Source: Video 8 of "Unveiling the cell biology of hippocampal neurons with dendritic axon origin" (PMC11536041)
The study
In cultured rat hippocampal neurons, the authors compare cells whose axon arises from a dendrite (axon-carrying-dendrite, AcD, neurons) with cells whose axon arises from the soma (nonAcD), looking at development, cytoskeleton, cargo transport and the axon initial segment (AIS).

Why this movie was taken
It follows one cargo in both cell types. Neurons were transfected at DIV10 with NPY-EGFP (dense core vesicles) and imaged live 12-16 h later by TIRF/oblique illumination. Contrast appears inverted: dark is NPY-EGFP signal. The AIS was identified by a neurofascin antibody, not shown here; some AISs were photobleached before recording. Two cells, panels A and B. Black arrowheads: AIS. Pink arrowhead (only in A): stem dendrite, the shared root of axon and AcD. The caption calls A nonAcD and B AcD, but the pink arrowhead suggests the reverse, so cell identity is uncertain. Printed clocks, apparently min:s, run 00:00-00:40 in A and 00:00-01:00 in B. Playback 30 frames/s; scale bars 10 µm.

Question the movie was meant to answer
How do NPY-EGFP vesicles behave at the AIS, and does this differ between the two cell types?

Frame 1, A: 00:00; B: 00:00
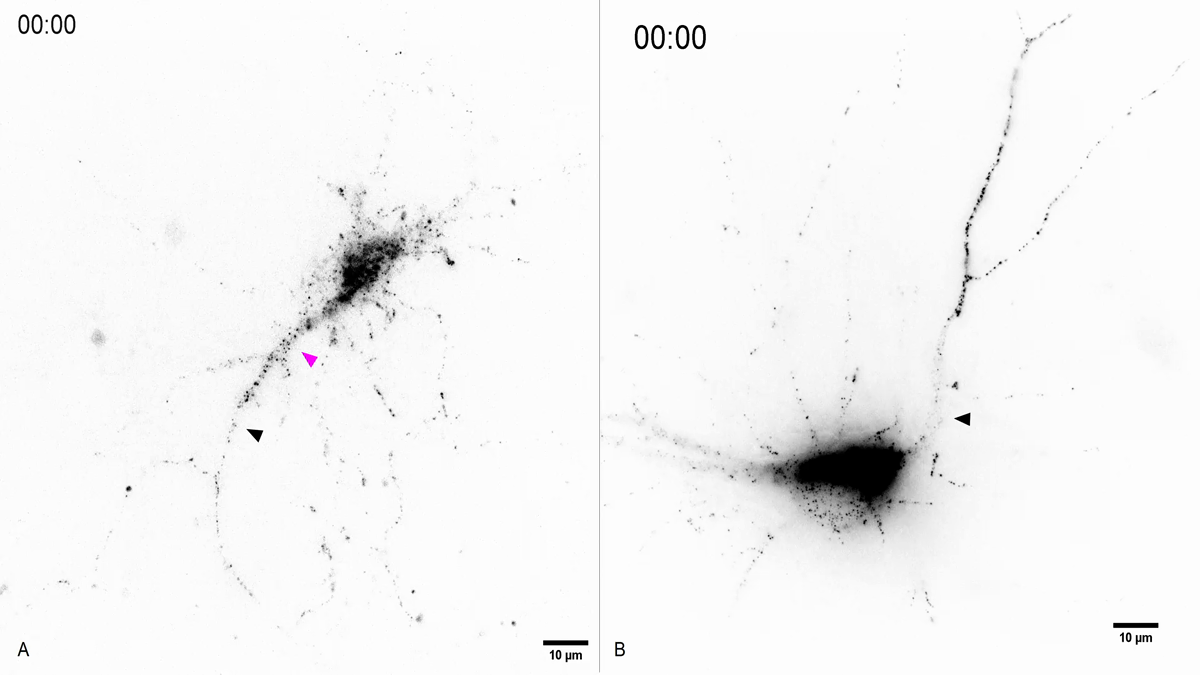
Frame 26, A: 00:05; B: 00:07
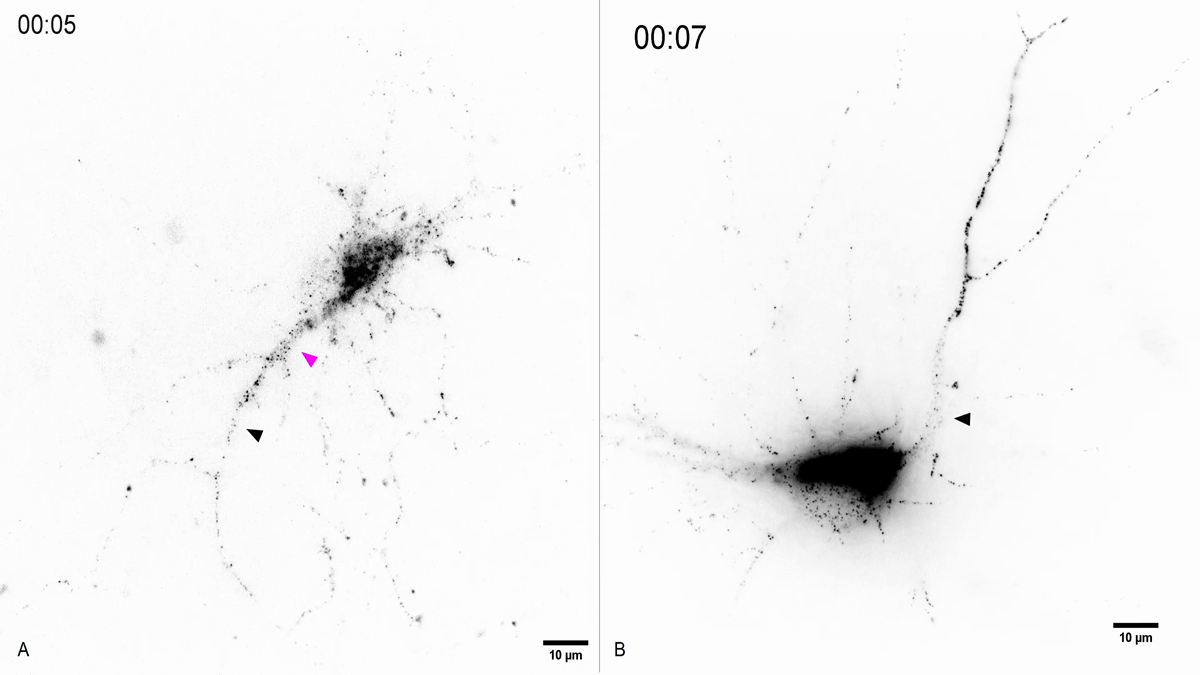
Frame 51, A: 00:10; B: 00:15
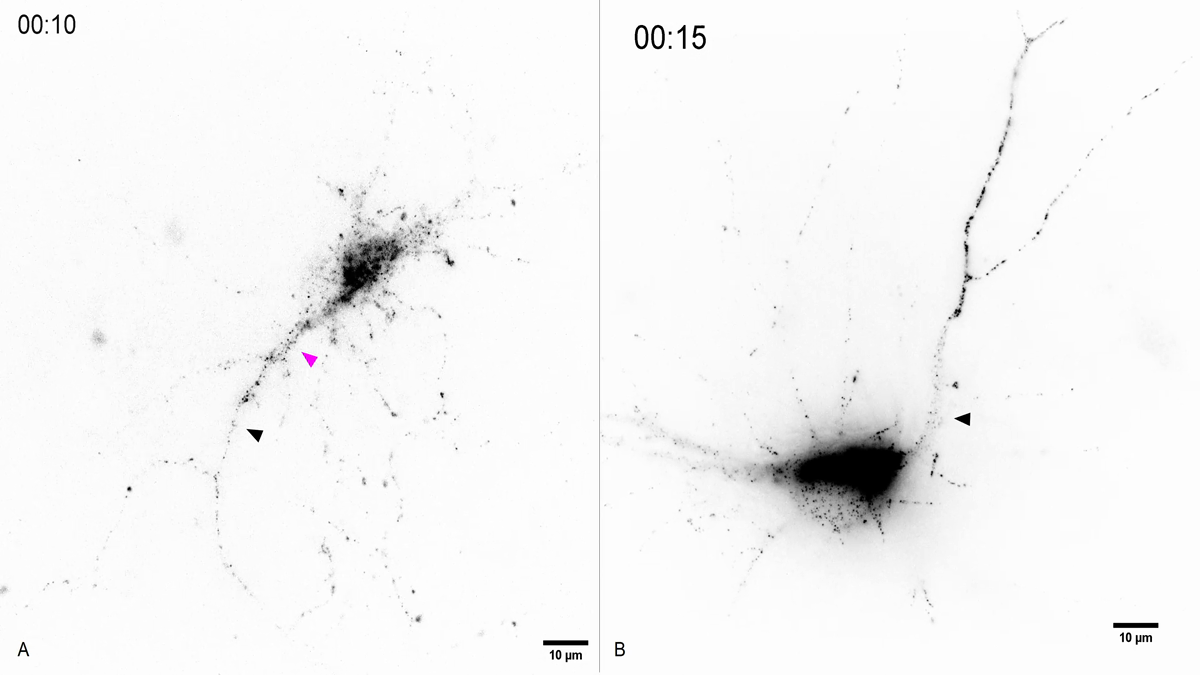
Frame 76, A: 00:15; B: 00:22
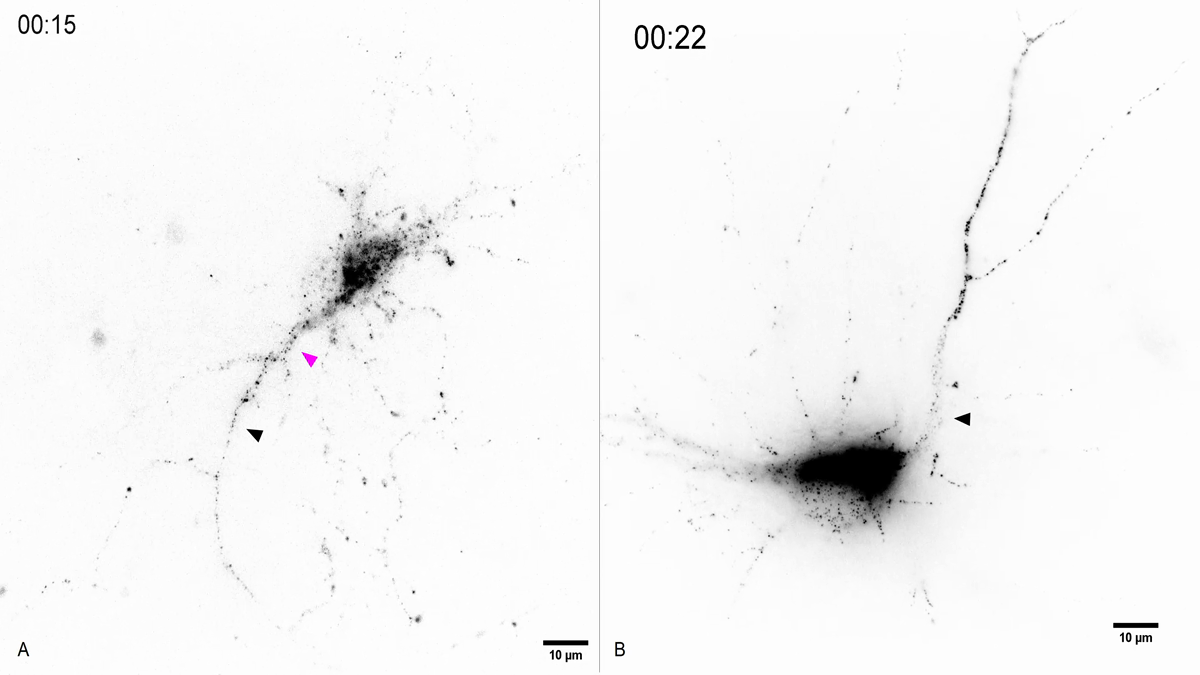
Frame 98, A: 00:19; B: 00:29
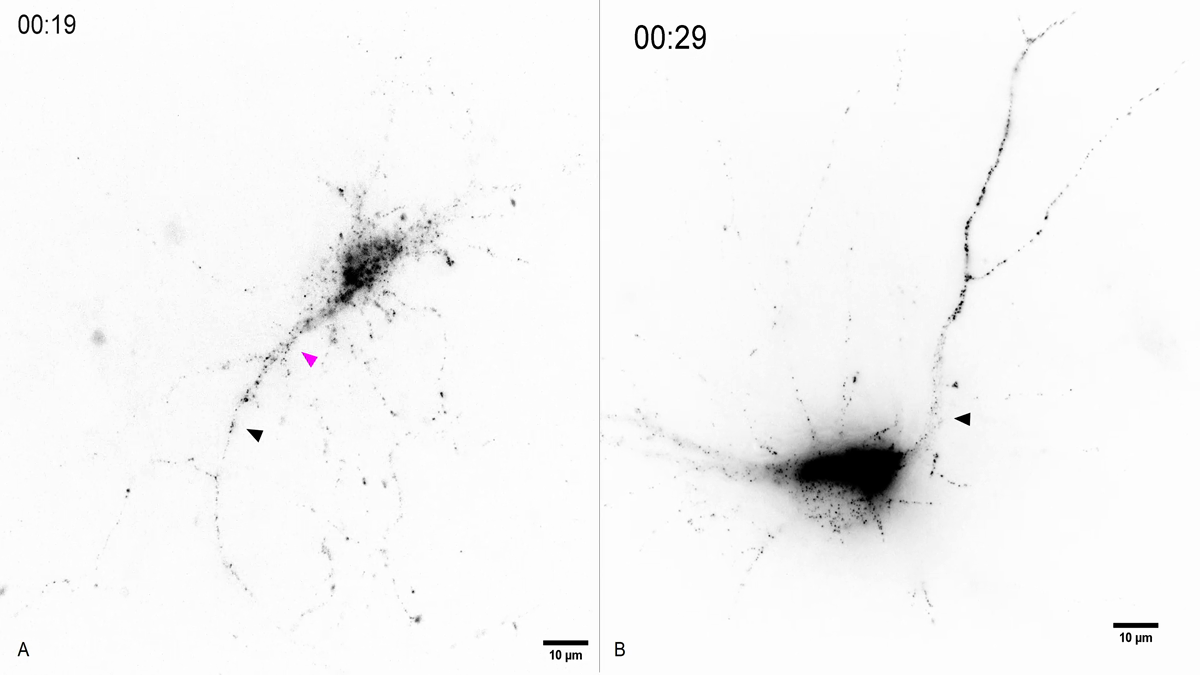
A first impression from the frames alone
A compact vesicle group persists at the AIS entrance while single vesicles halt at it, leave it or run straight past. The frames and tracked notes show the core of the group keeping its place for 59 s. One bright vesicle merges with it at about 9 s, and probably the same one leaves at 12.5 s. A second passes through without stopping at 32-33 s. The site therefore does not act as a compulsory gate. Inference: it is an optional anchoring site (actin patch, ER contact, microtubule ends or a local swelling) where vesicle-specific motor state decides capture. Known from other work: vesicles and lysosomes can stall at actin patches in proximal axons and dendrites. The background does not mention a parked pool at the junction of stem dendrite and AIS. Crowding hides vesicle identity during the 3 s hold.

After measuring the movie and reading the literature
A parked vesicle clump that others pass
Near the start of one neuron's axon a bright clump of neuropeptide vesicles stays put for a minute; of three clear vesicles reaching it one is delayed and two run past, but similar clumps and delays occur elsewhere in the same cell and the paper already shows this trace in a supplementary figure.

Neurons ship neuropeptides in dense core vesicles that run along microtubules, stop, and run again. The first reader saw a compact vesicle group near the start of the axon initial segment (AIS) that kept its place while single vesicles stopped or went past, and proposed an optional anchoring site. Whether that site is special needs many cells and cytoskeletal labels; this movie gives one cell and none, so cause is untested.

The observation holds. A kymograph shows an unbroken dark line for 300 frames, about 60 s; its peak moves by no more than a pixel and drift is negligible. Of three clear bright arrivals, one is delayed and two pass. The first comes in at 8.6-9 s, and a bright vesicle leaves at 12.5-13 s. The others cross at 32-33 s and 40-42 s. In this cell the clump is no compulsory gate.

Two results limit even this. The core is saturated in every frame, hiding exchange. Signal also sits on its flank before the first vesicle arrives and after one leaves, so a swap is possible.

The wider interpretation is weaker. By a strict speed criterion the three tracks hold three pauses: one of 2.2 s near the clump, and two further along, of 1.6 and 8.0 s. Pauses lie no closer to static puncta than chance, though three events give almost no power. Of 79 persistent puncta away from the soma ten are strong, and two as strong as the clump lie across the cell. In the lysosome movie and the second cell, static lines sit at many positions with traffic passing. This largely meets the reader's own refuting condition. Bleaching of the AIS may sharpen the contrast, but equally faint puncta beyond it argue against that as the whole story.

The paper already plots it. Figure S3C matches this cell by eye: the thick stationary line, the delayed vesicle and those that pass. NPY pauses are counted and do not differ between cell types; Figures 4 and S2 do the same for other cargoes, with average pauses of about 2-4 s. Figure S3A shows that the caption swaps the cells and, roughly mapped, puts the clump at or just inside the AIS.

Stalling at discrete sites is known for lysosomes at actin patches (PMC6669925), myosin-V-recruited Rab3 vesicles in the AIS (PMC5581344) and NPY organelles in vivo (PMC9718525). Verdict: real, ordinary, and already shown.

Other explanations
Probabilities overlap, because several can hold together.
1. Specific optional anchoring site at the AIS start (about 7%). For: 1 of 3 arrivals is delayed there; the core is very persistent. Against: 2 of 3 pass; 2 of 3 strict pauses are elsewhere, one of 8.0 s; two equally strong puncta lie far from the AIS; static lines at many positions in V9 and panel B.
2. Vesicle swap or optical crossing rather than one vesicle docking (about 35% for the 4 s delay). For: residual signal on the flank before arrival and after departure; saturated core. Against: the track is near-continuous on the flank at 0.1-0.6 µm/s.
3. Edge made by photobleaching the AIS (about 15% as a contributor to the clump's contrast). Methods say AISs of bright cells were bleached. For: static peaks fall from a median of 168 to 61 across the clump, mobile vesicles only from 211 to 177. Against: static peaks are still 61 beyond arc 165. It cannot explain the stops.
4. Debris or an aggregate as the core (about 10%): saturated and immobile, no second channel in the movie.
5. Drift or repeated frames: excluded.

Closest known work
PMC11536041 (source, opened in part): same cell and events in Fig. S3 C; pausing quantified, clump not discussed. This is the nearest.
PMC6669925 (opened in part): lysosomes and kinesin-driven peroxisomes stall at dendritic F-actin patches, often at spine bases. Same: pauses at discrete sites. Differs: cargo, dendrites, actin labelled.
PMC5581344 (opened in part): recruited myosin-V makes immobile peroxisome and Rab3 clusters in the proximal axon, 92% of Rab3 clusters in the AIS. Differs: induced, not NPY.
PMC9718525 (opened in part): NPY organelles in vivo pause, overtake and pass each other, and pause at synapses. Differs: thalamocortical axons in cortex, not the AIS.
PMC4341531 (not opened, abstract only): stationary dense core vesicles at terminals.
Left as new: only a remark, from 1 cell, that a static NPY clump lies at the proximal AIS.

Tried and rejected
Core turnover from intensity: not measurable, saturated in every frame. Pauses tied to static puncta: no sign (p=0.64), but n=3. Photobleaching as the full explanation: not upheld, static puncta beyond the AIS are equally faint. Repeated frames and drift: excluded. Panel B as an independent NPY test: weak, its proximal axon looks bleached and its dense static group starts distally at about arc 150. V6: stills only, mostly diffuse near the AIS. Enrichment at the AIS start: cannot be run with one NPY AcD cell. Certain identity of the delayed vesicle: withdrawn after a check.

